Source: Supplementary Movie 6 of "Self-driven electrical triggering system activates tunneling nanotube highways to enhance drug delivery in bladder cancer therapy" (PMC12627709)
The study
The authors make barium titanate (BTO) nanoparticles that produce charge under mechanical force, carrying a drug and folic acid (FA) for targeting, and test how they move in and between mouse bladder cancer cells (MB49). For imaging, the dye Cy5 replaces the drug.

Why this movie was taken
It belongs to a live-cell photobleaching (FRAP) set of three conditions: free Cy5, BTO-Cy5/FA, and BTO-Cy5/FA plus ultrasound. This one is BTO-Cy5/FA without ultrasound, a control. Cells took up particles (50 µg/mL) for 6 h and were washed. Red is Cy5; the paper also lists a Hoechst nuclear stain (blue), not evident in the two frames checked. Single panel. Circles 1 and 2 are drawn on the image; from the methods, 1 (on the cell) is probably the bleached region and 2 the equal-sized blank control. Bleaching used 640 nm at full power, set to stop when the region reached 30% of its initial signal. Stated scale bar 10 µm; no clock, frame interval not given.

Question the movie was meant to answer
Without ultrasound, how does Cy5 signal in the bleached region and the rest of the cell change over the recording?

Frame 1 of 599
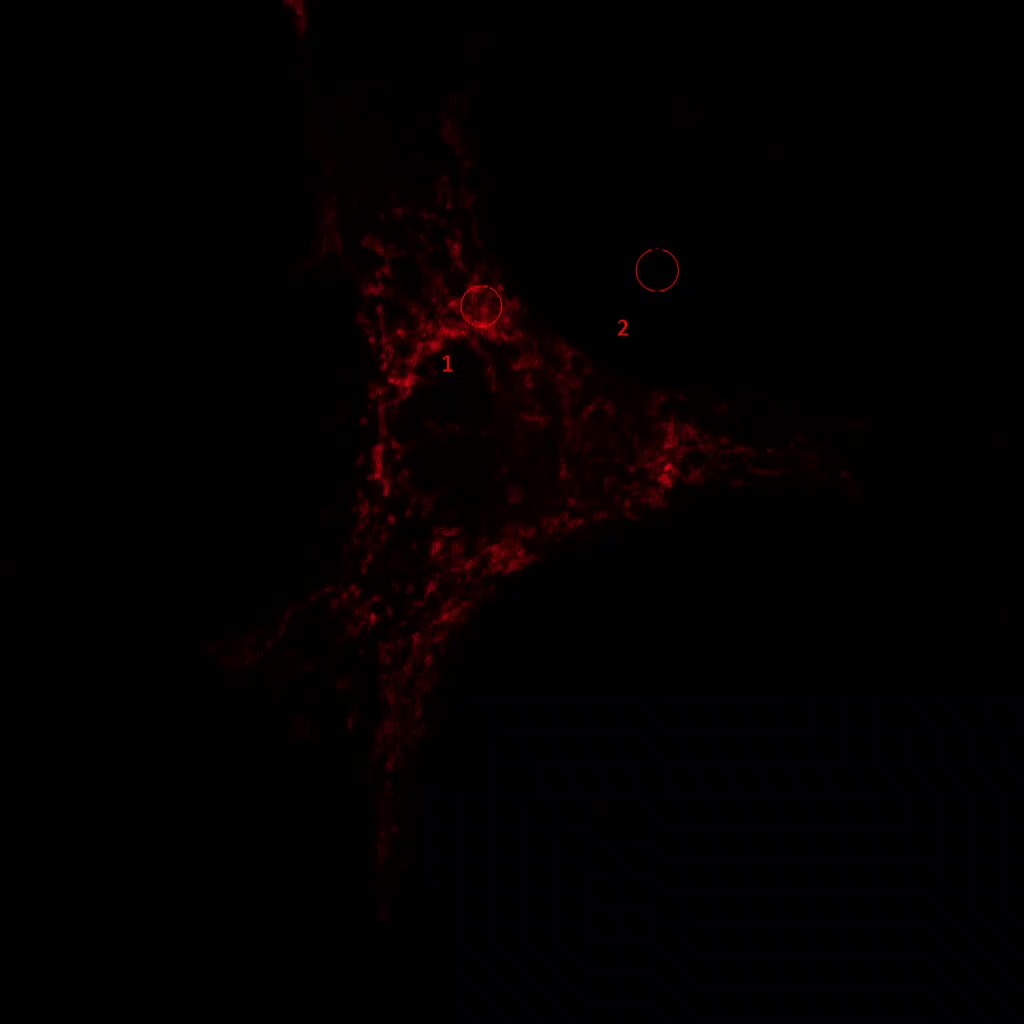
This mouse bladder cancer cell has loaded itself with Cy5 and holds it in discrete cytoplasmic structures rather than as a free, evenly spread dye. Folic acid on the particles is meant to engage folate receptors; in other cells, such cargo is endocytosed and carried through endosomes toward lysosomes, with motors moving the vesicles along microtubules. Here, after 6 h of uptake, Cy5 fills grains and short threads crowded around a large dark area, probably the nucleus, and extends into the cell's tapering processes. The grains fit endosomes and lysosomes, but the thread-like elements could also be mitochondria, which some cationic cyanine dyes enter, so Cy5 may not everywhere mark intact particles. No organelle marker settles this.

The experiment will destroy Cy5 fluorescence in a small patch and ask whether unbleached Cy5 moves in. Diffusing dye should refill it quickly and smoothly; vesicle-bound cargo should return slowly and in pieces, or hardly at all, if its carriers stay put. Without ultrasound, only the cell's own transport and passive diffusion should drive this.

The cell appears unbleached so far: the perinuclear cluster in region 1 is as bright as its neighbours, while region 2, outside the cell, is dark.

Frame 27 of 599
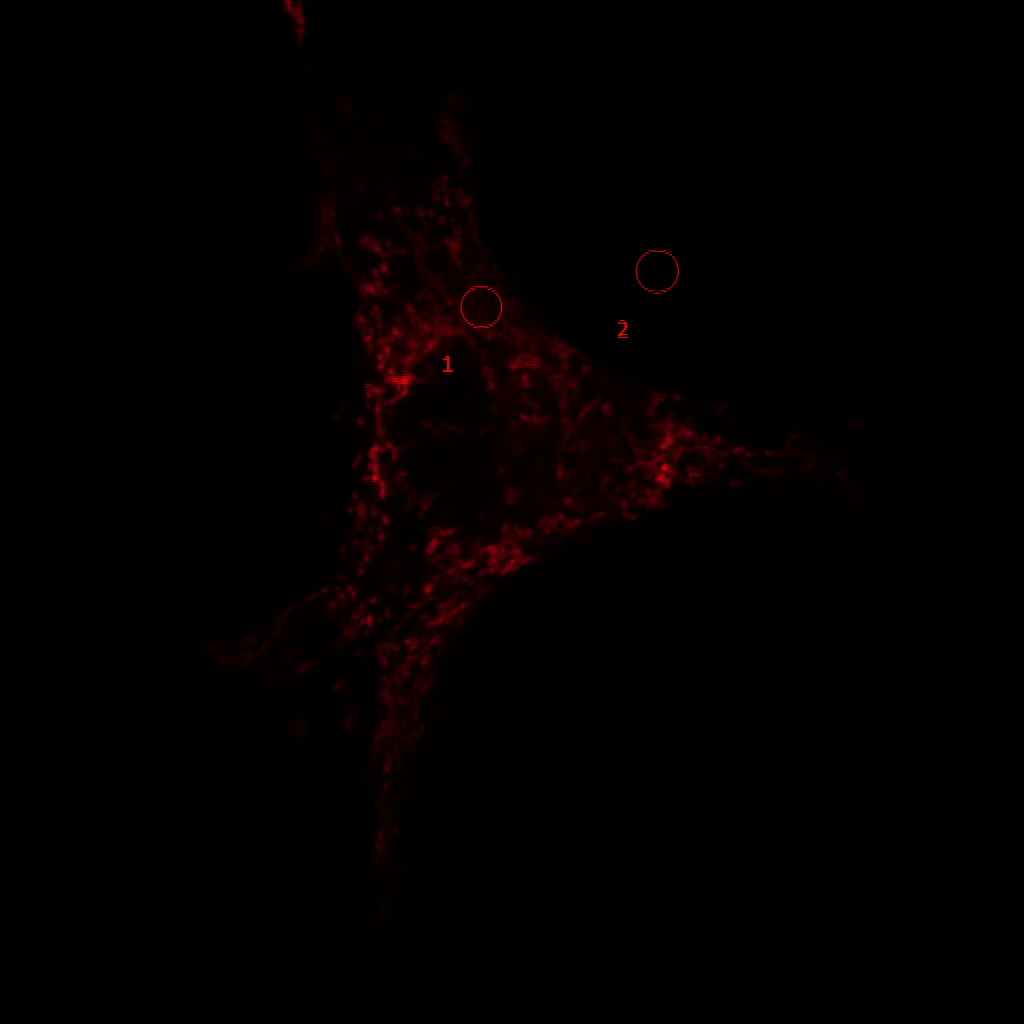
The laser is now destroying Cy5 in region 1, confirming it as the bleach target, and the cell's stores around it then change in an outward sequence. Region 1 holds its signal until frame 4, falls to about 40% by frame 10 and reaches about 28% near frame 26, when the loss stops.

Along the nearby edge of the presumed nucleus, organelles first brighten by about a fifth and then lose their crisp grains to a faint haze. Those beside the circle change first and those farther away change later; by the end the front lies about three circle radii from the centre of the patch. Clusters at the far side of the cell and in its processes keep their signal, so whole-cell fading from imaging cannot explain this.

Direct bleaching by stray light should not brighten organelles first, so stray light alone is unlikely. Mobile Cy5 draining into the beam could dim the neighbours. The brightening before the loss fits better with light-stressed organelles releasing concentrated, partly quenched dye, one after another. In neurons, a cationic dye escaping mitochondria becomes brighter as it unquenches (PMC3587568). No marker reports release here, so this remains a guess.

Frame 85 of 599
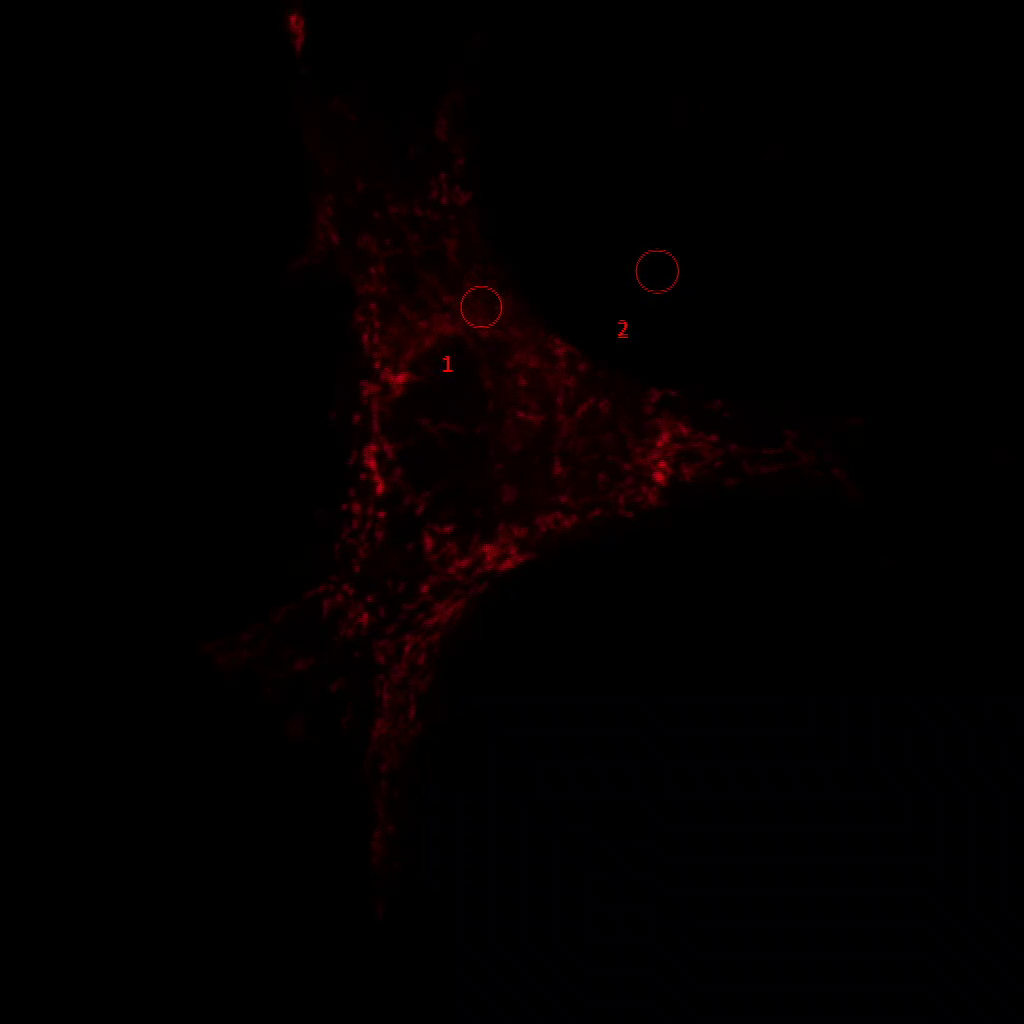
The cell now partly refills the bleached patch with diffuse Cy5. Region 1 rises from about 29% to 43% of its original signal, fastest just after the loss ended, although no bright grain moves in. The cytoplasm just outside the circle stays level or dims, so a general brightening of the cell does not account for this rise. A mobile pool therefore exists, and it arrives as haze, not as visible carriers.

The outward change in the perinuclear stores continues. Grains along the arc brighten briefly and then blur, and by about frame 50 the front has reached roughly five circle radii from the centre of the patch before slowing. Clusters along the far edge and at the base of the processes keep or gain signal. Continued release from light-stressed organelles or loss of mobile dye toward the patch could each extend the front after the bleach has ended.

Elsewhere, haze between the grains strengthens, and a soft Cy5 patch begins to appear beside the nucleus, facing the broad cytoplasm. A bright clump in a distant process moves toward the cell body, by motors or by retraction of the process.

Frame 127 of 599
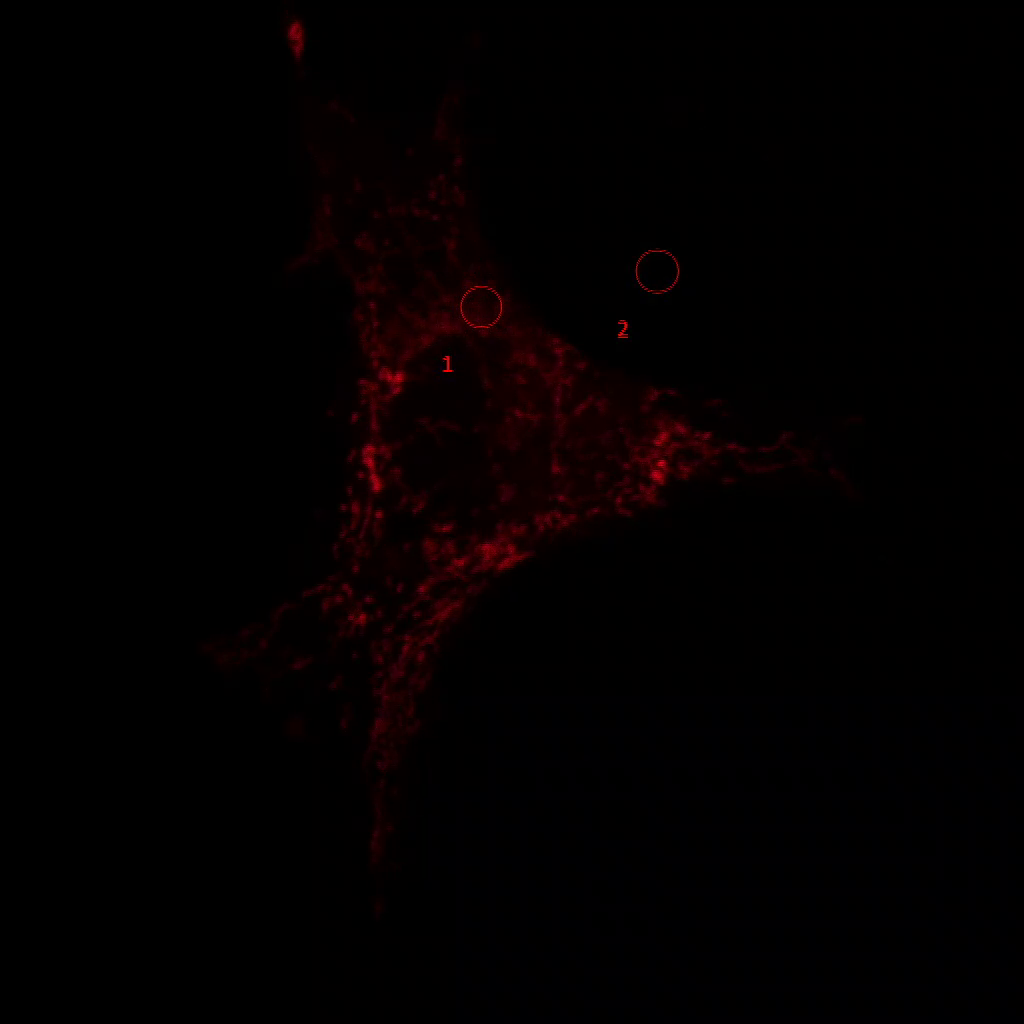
The cell's refilling of the bleached patch slows sharply but does not stop. Region 1 gains only about 4% on its value at frame 85, as a nearly even haze, and still receives no bright Cy5-loaded structure. A mobile pool is therefore present, but the missing grains are not replaced, so much of the Cy5 behaves as cargo held in organelles.

The stores nearest the patch now largely keep their brightness, so the earlier spreading loss has slowed, although grains farther along the arc still blur a little. Since the loss in region 1 ended near frame 26, this late blurring is not the bleach pulse itself.

Organelles continue to rearrange locally. In the process nearest the nucleus, some grains line up into longer threads, and the clump in the distant process becomes more compact and shifts further toward the cell body. The threads could be mitochondria, tubular endosomes or vesicles lined up on microtubules. Meanwhile the haze between grains and the soft patch beside the nucleus strengthen slowly, while visible carriers move little Cy5 across the cell.

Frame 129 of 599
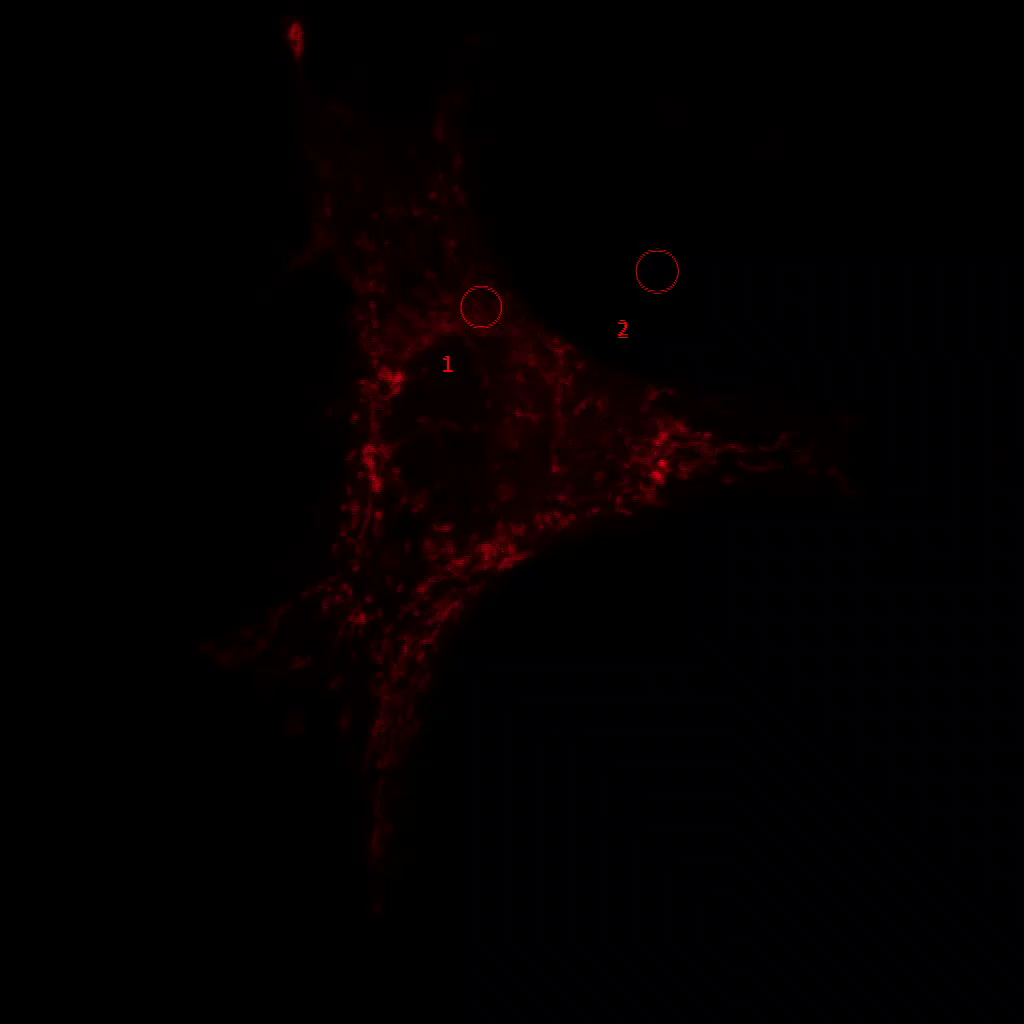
The cell did not visibly redistribute its Cy5 over these two frame steps. Region 1 keeps the same faint haze and receives no bright grain, while the perinuclear clusters, the stores at the base of the processes and the distant clump stay in place. Over so short a span, this shows only that most loaded organelles are not making large, fast jumps. It cannot exclude slow exchange with the bleached patch.

Some fine threads, including the faint ones over the presumed nucleus, look weaker or more broken in the last frame, but this occurs across the whole cell at once and is probably a change in image sharpness, not organelles fragmenting or releasing dye. For the same reason, my earlier remark that grains were lining up into longer threads should be held more loosely, although the long thread beside the nucleus persists and is probably a real structure.

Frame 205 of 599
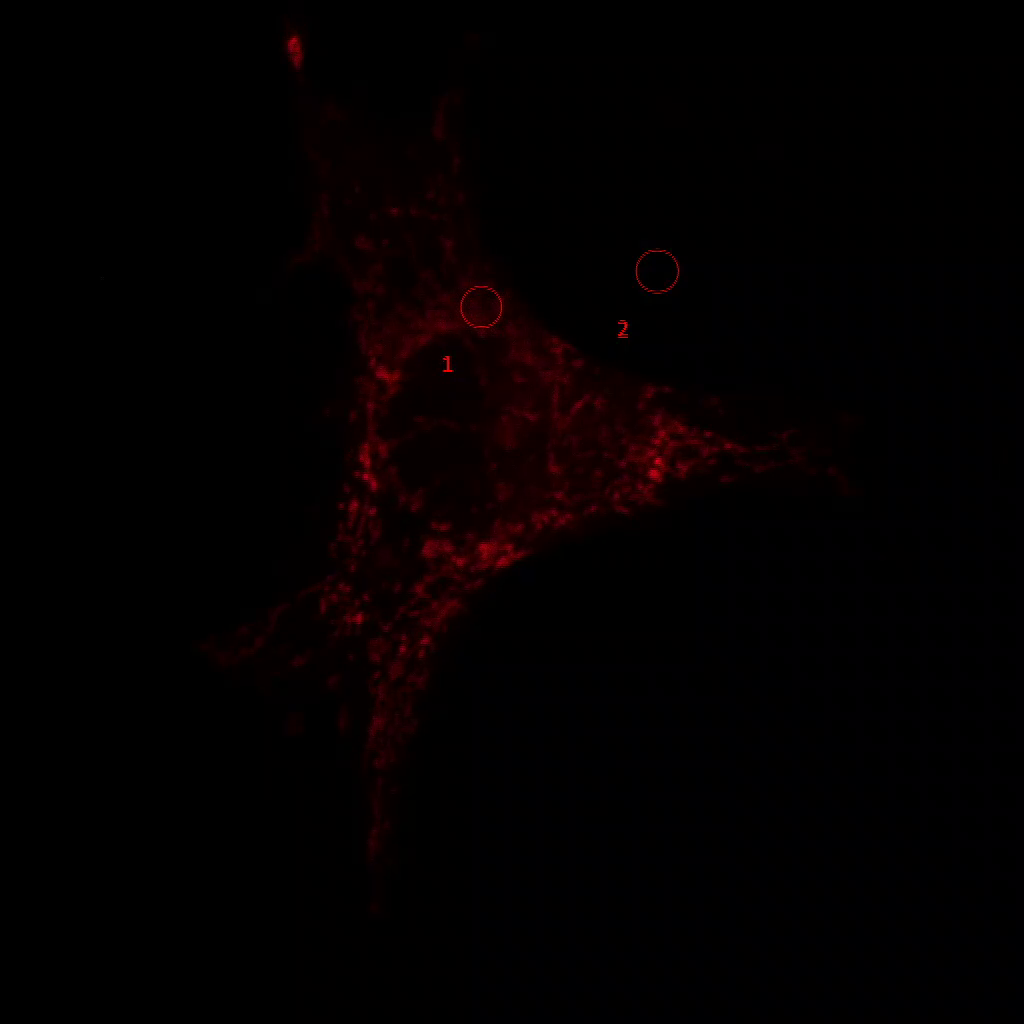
The cell keeps refilling the bleached patch slowly with diffuse Cy5 while its loaded organelles rearrange over short distances. Region 1 rises from about 46% to 51% of its original signal, a steady gain well above flicker, with no bright structure arriving. The rest of the cell brightens by a similar proportion, so part of this gain may be a general rise in haze and not exchange with the patch. Dye leaving organelles, loss of quenching or a changing focal plane could raise the haze.

Elsewhere, the bright cluster on the nucleus's far flank loosens into smaller grains and a thread, while grains on the side opposite region 1 gather into a denser clump. Next to the long thread beside the nucleus, a slanting thread becomes more distinct and comes to lie against it, so these elongated structures look more like mitochondria or tubular endosomes than chance rows of vesicles. The soft patch on the nuclear flank facing the broad cytoplasm also strengthens, by about a third. The clump in the distant process creeps further toward the cell body, which could be motor-driven transport or the process retracting.

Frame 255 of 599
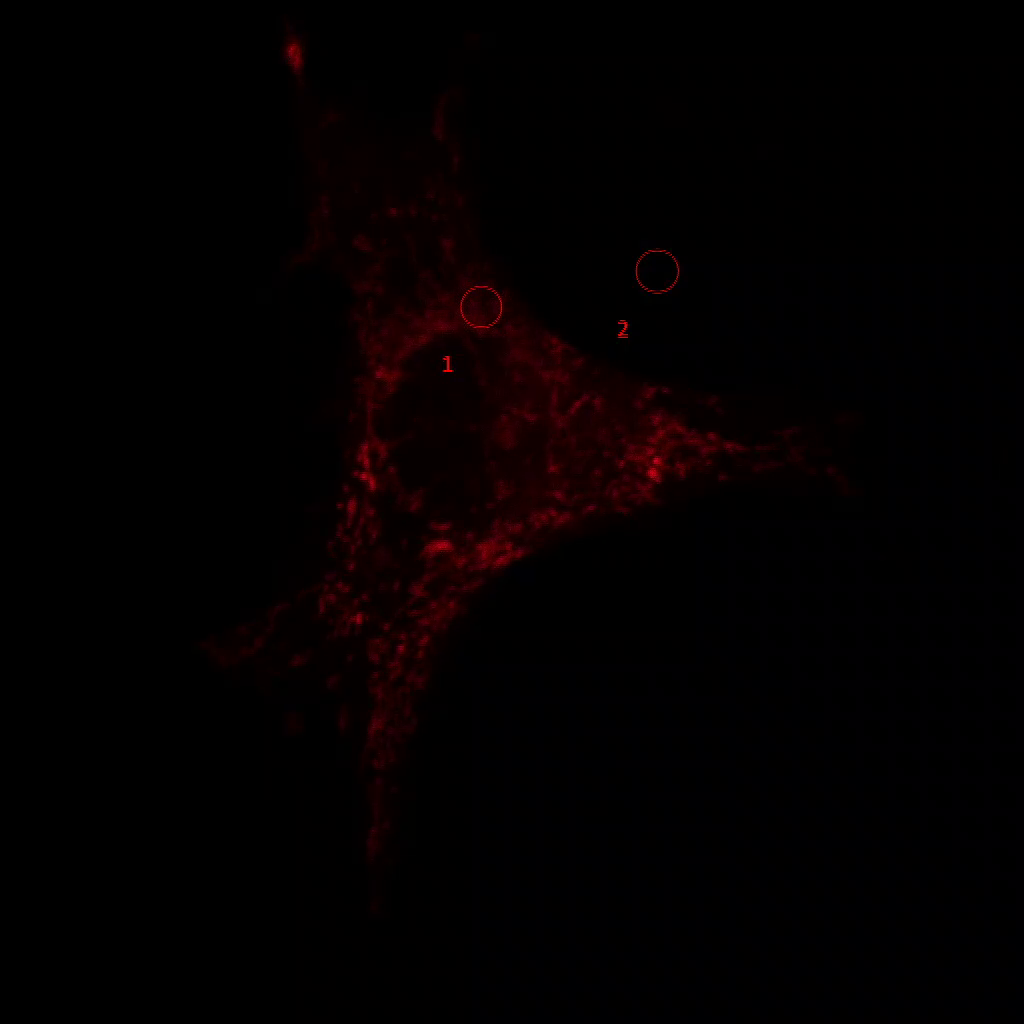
The cell continues to add diffuse Cy5 to the bleached patch while it reshapes loaded organelles elsewhere. Region 1 rises to about 54% of its original signal and no bright grain enters. The gain is similar to the rise across the rest of the cell, so it does not by itself show fast exchange between the patch and its neighbours.

The clearest remodelling is at the nuclear edge opposite region 1, where a rounded clump gradually becomes a brighter, arched body from about the middle of the interval and keeps that form. Organelles clustering or fusing, or one turning into the focal plane, could each produce this. The long thread and the slanting one beside it both persist, although their contrast falls as haze builds around them, and faint strands across the presumed nucleus fade, probably as organelles above or below it shift out of focus. The soft patch on the nuclear flank keeps strengthening. The distant clump again creeps toward the cell body.

The main perinuclear and process-base stores hold their places, so without ultrasound, visible organelle movement remains mostly local.

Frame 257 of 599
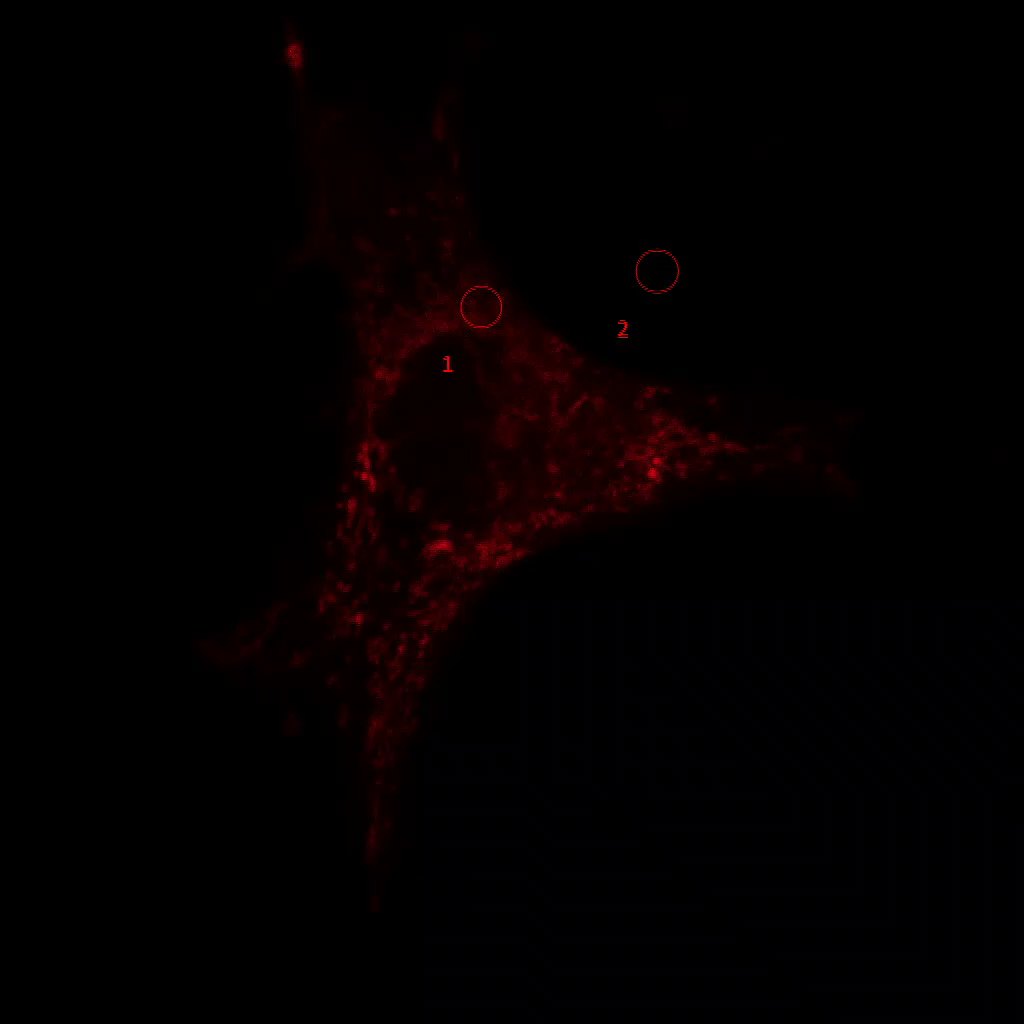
The cell did not visibly move Cy5 over these two frame steps. The bleached patch keeps its partial haze and gains no bright grain, while the arched body at the opposite nuclear edge, the slanting and long threads and the process-base clusters stay in place. Because these structures persist, they are probably real organelles or organelle clusters, but so short a span cannot exclude slow exchange with the patch.

Faint grains and strands in the broad cytoplasm beyond region 1 weaken abruptly in the last frame, while diffuse signal steps up slightly across the cell. Fine detail softens everywhere in that single step, much as it did around frame 129, so this is more likely a video-encoding refresh than dye release or organelle breakup. I would therefore hold my earlier reading of the focus shift over the nucleus more loosely.

